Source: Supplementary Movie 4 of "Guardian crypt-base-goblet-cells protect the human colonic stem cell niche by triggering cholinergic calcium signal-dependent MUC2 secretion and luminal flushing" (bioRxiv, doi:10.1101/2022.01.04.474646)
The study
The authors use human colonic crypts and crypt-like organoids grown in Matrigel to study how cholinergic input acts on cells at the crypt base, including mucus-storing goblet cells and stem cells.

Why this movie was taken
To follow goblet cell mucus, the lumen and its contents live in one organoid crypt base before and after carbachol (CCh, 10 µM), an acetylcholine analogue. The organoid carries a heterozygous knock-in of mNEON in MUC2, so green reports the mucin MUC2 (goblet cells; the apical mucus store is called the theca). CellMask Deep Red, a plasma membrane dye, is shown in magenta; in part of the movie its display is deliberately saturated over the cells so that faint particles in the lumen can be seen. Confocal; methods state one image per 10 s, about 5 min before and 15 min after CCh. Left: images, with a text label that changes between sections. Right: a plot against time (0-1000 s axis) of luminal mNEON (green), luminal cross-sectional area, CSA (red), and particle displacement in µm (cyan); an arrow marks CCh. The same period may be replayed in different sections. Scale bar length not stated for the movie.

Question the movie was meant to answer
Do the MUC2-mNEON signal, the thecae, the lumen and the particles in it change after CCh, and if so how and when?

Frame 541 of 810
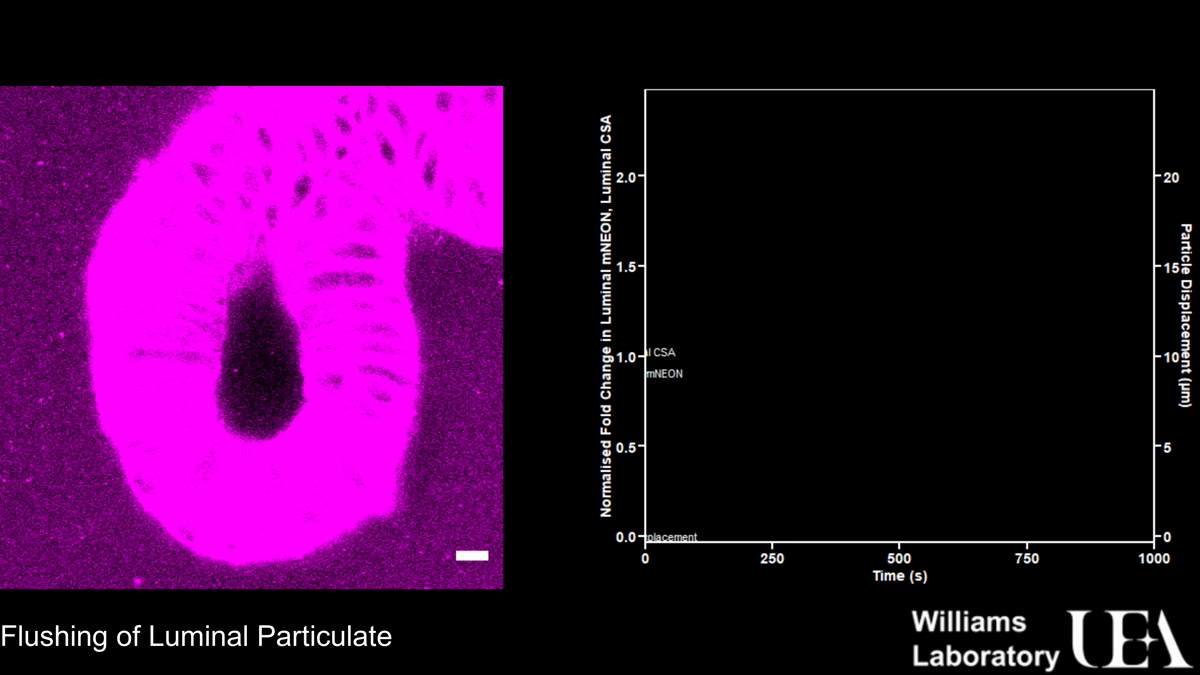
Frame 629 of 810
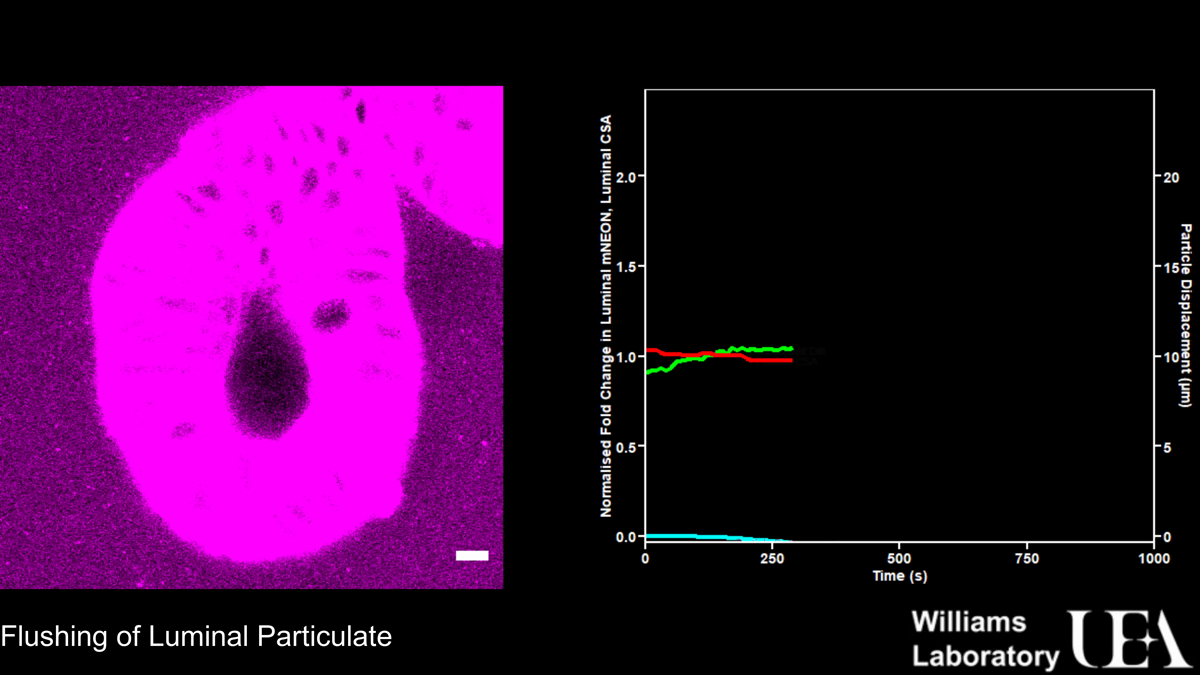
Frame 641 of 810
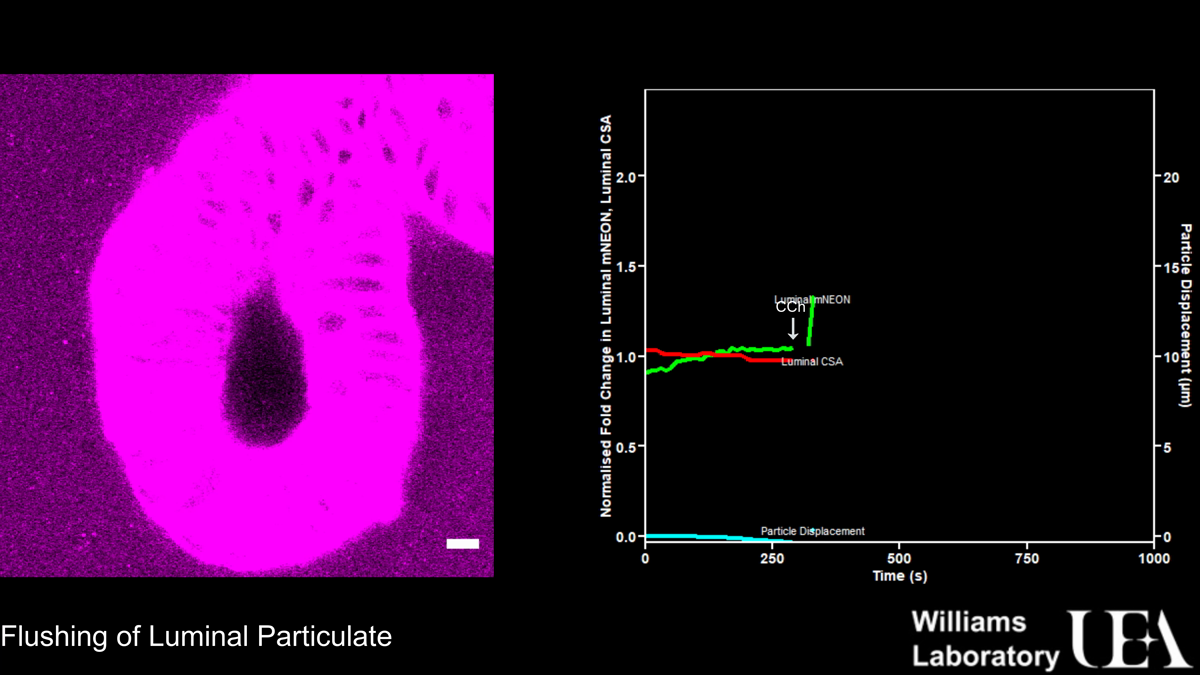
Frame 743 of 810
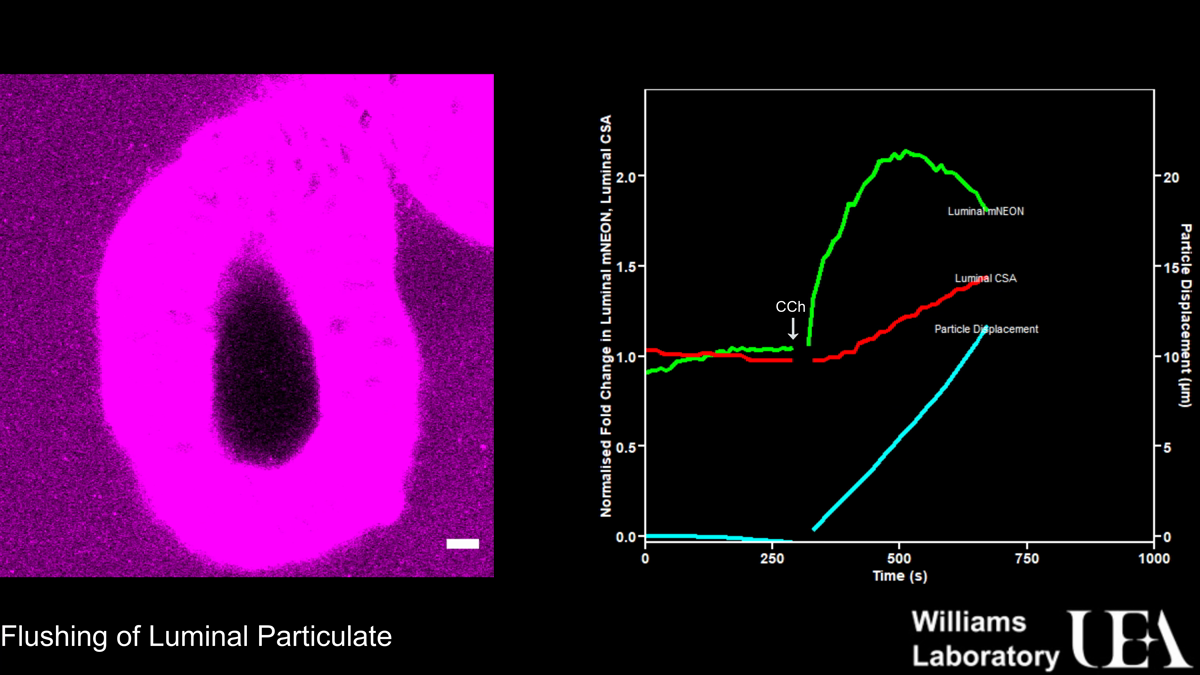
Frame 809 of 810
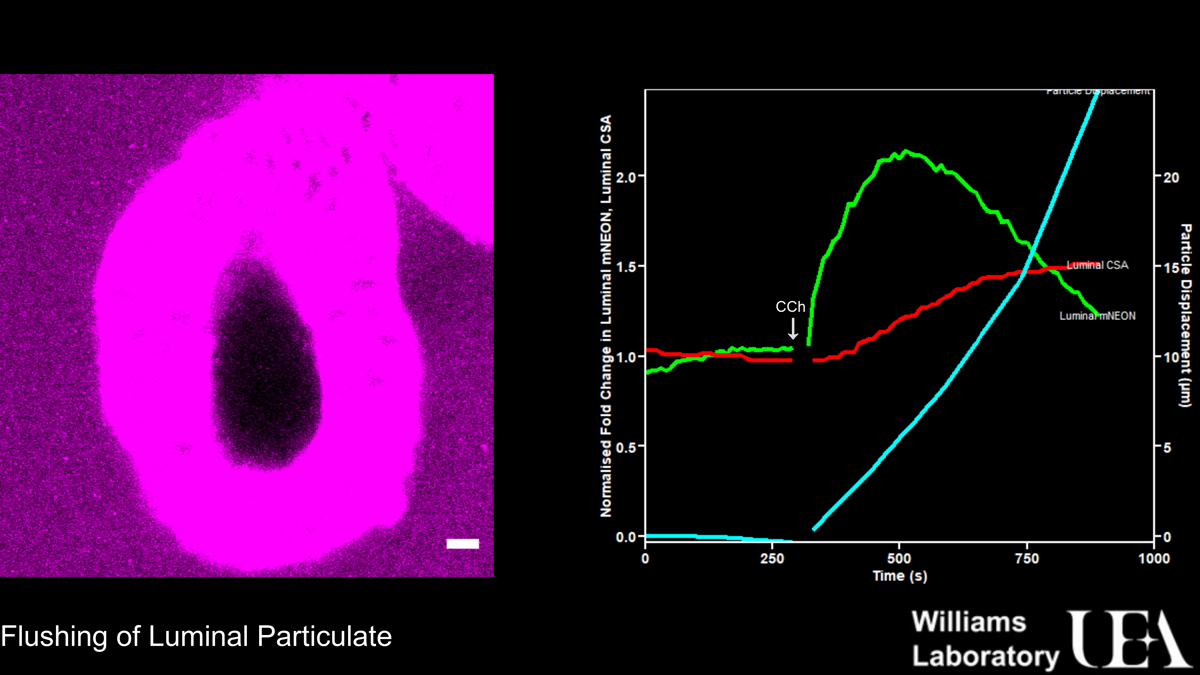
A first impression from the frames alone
Luminal flow speeds up as expansion ends, as if secreted fluid switches from filling to flushing. Seen: CSA nearly plateaus from about 690-700 s, while the displacement trace steepens near 745 s from about 0.04 to 0.07 µm/s and a midline speck keeps climbing. Established: in a sealed tube with one outlet, secretion equals storage plus outflow. Inference: once a wall of limited stretch stops storing fluid, steady secretion must leave as faster flow, so a speed-up needs no stronger secretion. The alternatives are opening of an outlet above the plane, a particle moving into faster flow, or a change in tracked particle. The sharpness of the kink and its delay after the CSA bend make a tracking change a serious rival.

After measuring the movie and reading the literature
Crypt outflow speeds up gradually as filling ends
In one lab-grown human colon crypt given a nerve-signal mimic, specks in the lumen drifted towards the exit ever faster, partly because flow is faster further from the closed end and partly, it seems, because the lumen stopped swelling and held back less fluid, with no sign that secretion increased.

This is one organoid in one plane; depth, the outlet and gel stiffness could not be tested, so the cause is inferred. One direct test, constant secretion under a parabolic flow profile, came out against the reader.

Carbachol makes the crypt discharge mucus, widen its lumen and push specks towards the mouth. The reader saw the displacement trace steepen near 745 s as growth stopped and proposed that steady secretion switches from filling to flushing.

The trace does kink, from 0.040 to 0.069 µm/s at about 740 s. The specks do not. Midline speck B is visible throughout and accelerates smoothly, 0.038 µm/s at 670 s, 0.059 at 760 s, 0.074 at 820 s. After 490 s the trace follows B measured from the retreating lumen base, but it is drawn as four straight segments, and it fails to follow B before about 400 s. The sharp kink is probably a drawing or tracking effect. Across all specks, 14 of 15 tracks are faster in their second half. Before carbachol, 54 of 54 detections were stationary.

In a blind tube with secreting walls, flow increases away from the closed end. B's advance along that gradient explains 48-64% of its lab-frame acceleration and 72-91% in the base frame. This ordinary effect was one of the reader's alternatives. It is not clearly enough: at the same place, B, passing later, moves 1.49 times faster than A did. That is the only well-sampled pair across the plateau; two thin pairs agree (1.35, 1.23), and an off-axis pair before the plateau shows almost no change (1.07). Speed per distance rises in 11 of 15 tracks, and the exceptions mostly end by 700 s.

Over 530-860 s, lumen storage falls from 0.48 to 0.02 and outflow rises from 0.24 to 0.39 per wall length, while their sum falls from 0.72 to 0.41, with three lumen thresholds agreeing. Faster outflow therefore needs no stronger secretion here. But secretion is probably not steady: it looks constant only with plug-like flow, which slower off-axis specks disfavour. Outflow was also fairly high (0.31) at 450-530 s, when storage was greatest, which a simple switch does not predict. The last bins rest on two or three specks.

A stretch-limited wall is not supported: the outer contour shows no net stretch, and Fig. 7e shows shortening cells. Filling may end because cells stop shrinking; untested.

The paper, including Figs 7, 8, S7 and S8, gives one peak-velocity flow rate per lumen and, in the passages read, does not discuss acceleration. Such a rate depends on when and where it is read and omits fluid stored in the lumen. No other movie contains luminal specks.

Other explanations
Straight-segment drawing or tracking makes a smooth curve look kinked: four-segment trace, straight tracks in Fig. 7i. The authors' averaging is not described, so not proved (0.7, for the kink only).
Track replaced at the kink: fast speck F is last seen at 770 s, so a mean over tracks could be affected (0.35 as a contributor to the kink). B accelerates without replacement, so it does not explain the acceleration (0.1).
Particle moves into faster flow: the larger part in the base frame. Alone it needs A and B, near the same midline position, to differ by depth; not testable in one plane (0.25 as sole cause).
Outlet opens above the plane: outlet not visible, would also end storage (0.15).
Late increase in secretion: total does not rise in 3 of 3 thresholds and both profiles (0.1). Net uptake from the bath is a different quantity and was not measurable.
Focus change: the outer contour jumps across the CCh gap (45,875 to 48,740 px), so nothing is compared across it. Drift after CCh <=0.2 px vertically; sideways about 5.7 px over the whole period, small for axial speeds. Slow focus change after CCh is not excluded (0.1).

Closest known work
Nearest paper opened: the source preprint (10.1101/2022.01.04.474646). Same: this movie, CSA growth, cell shortening, particle flow and the flow equation. Left as new, in one organoid: gradual acceleration of individual specks, its split into position and time, and the storage-plus-outflow sum.
PMC13038920, review of colonic fluid and mucus secretion (opened, keyword passages only): no passage on crypt luminal velocity or filling then outflow was returned.
Not opened: Halm and Halm 2000 (cited source of the equation; no PMC copy came up), so whether it reports acceleration is unknown. PMC6389922 (Paneth granule secretion in enteroids) and PMC13578819 (vas deferens flow and lumen remodelling) were seen only as search openings.
Ten searches of open papers found no report of crypt flow accelerating as lumen expansion ends.

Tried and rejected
First linker ran wrongly for A early on and A3 jumped to D; replaced by shortest-path tracking (16) and checked with independent linking (38). A was cut at 680 s because it shifts sideways; F may be the same speck. Smoothed end slopes are edge effects. One-kink fit to B put the break near 715 s but fitted worse than an exponential (AIC -3.7 v -21.1); a cubic was better still (-27.1). Epithelial volume was too noisy to test supply from shrinking cells (29). The earlier phrase 'outflow doubles' is withdrawn: per wall length it rises about 1.6-fold from 530-610 to 770-860 s, and 1.3-fold from its 450-530 s value (39). mNEON washout not used: dilution, bleaching and outflow cannot be separated.

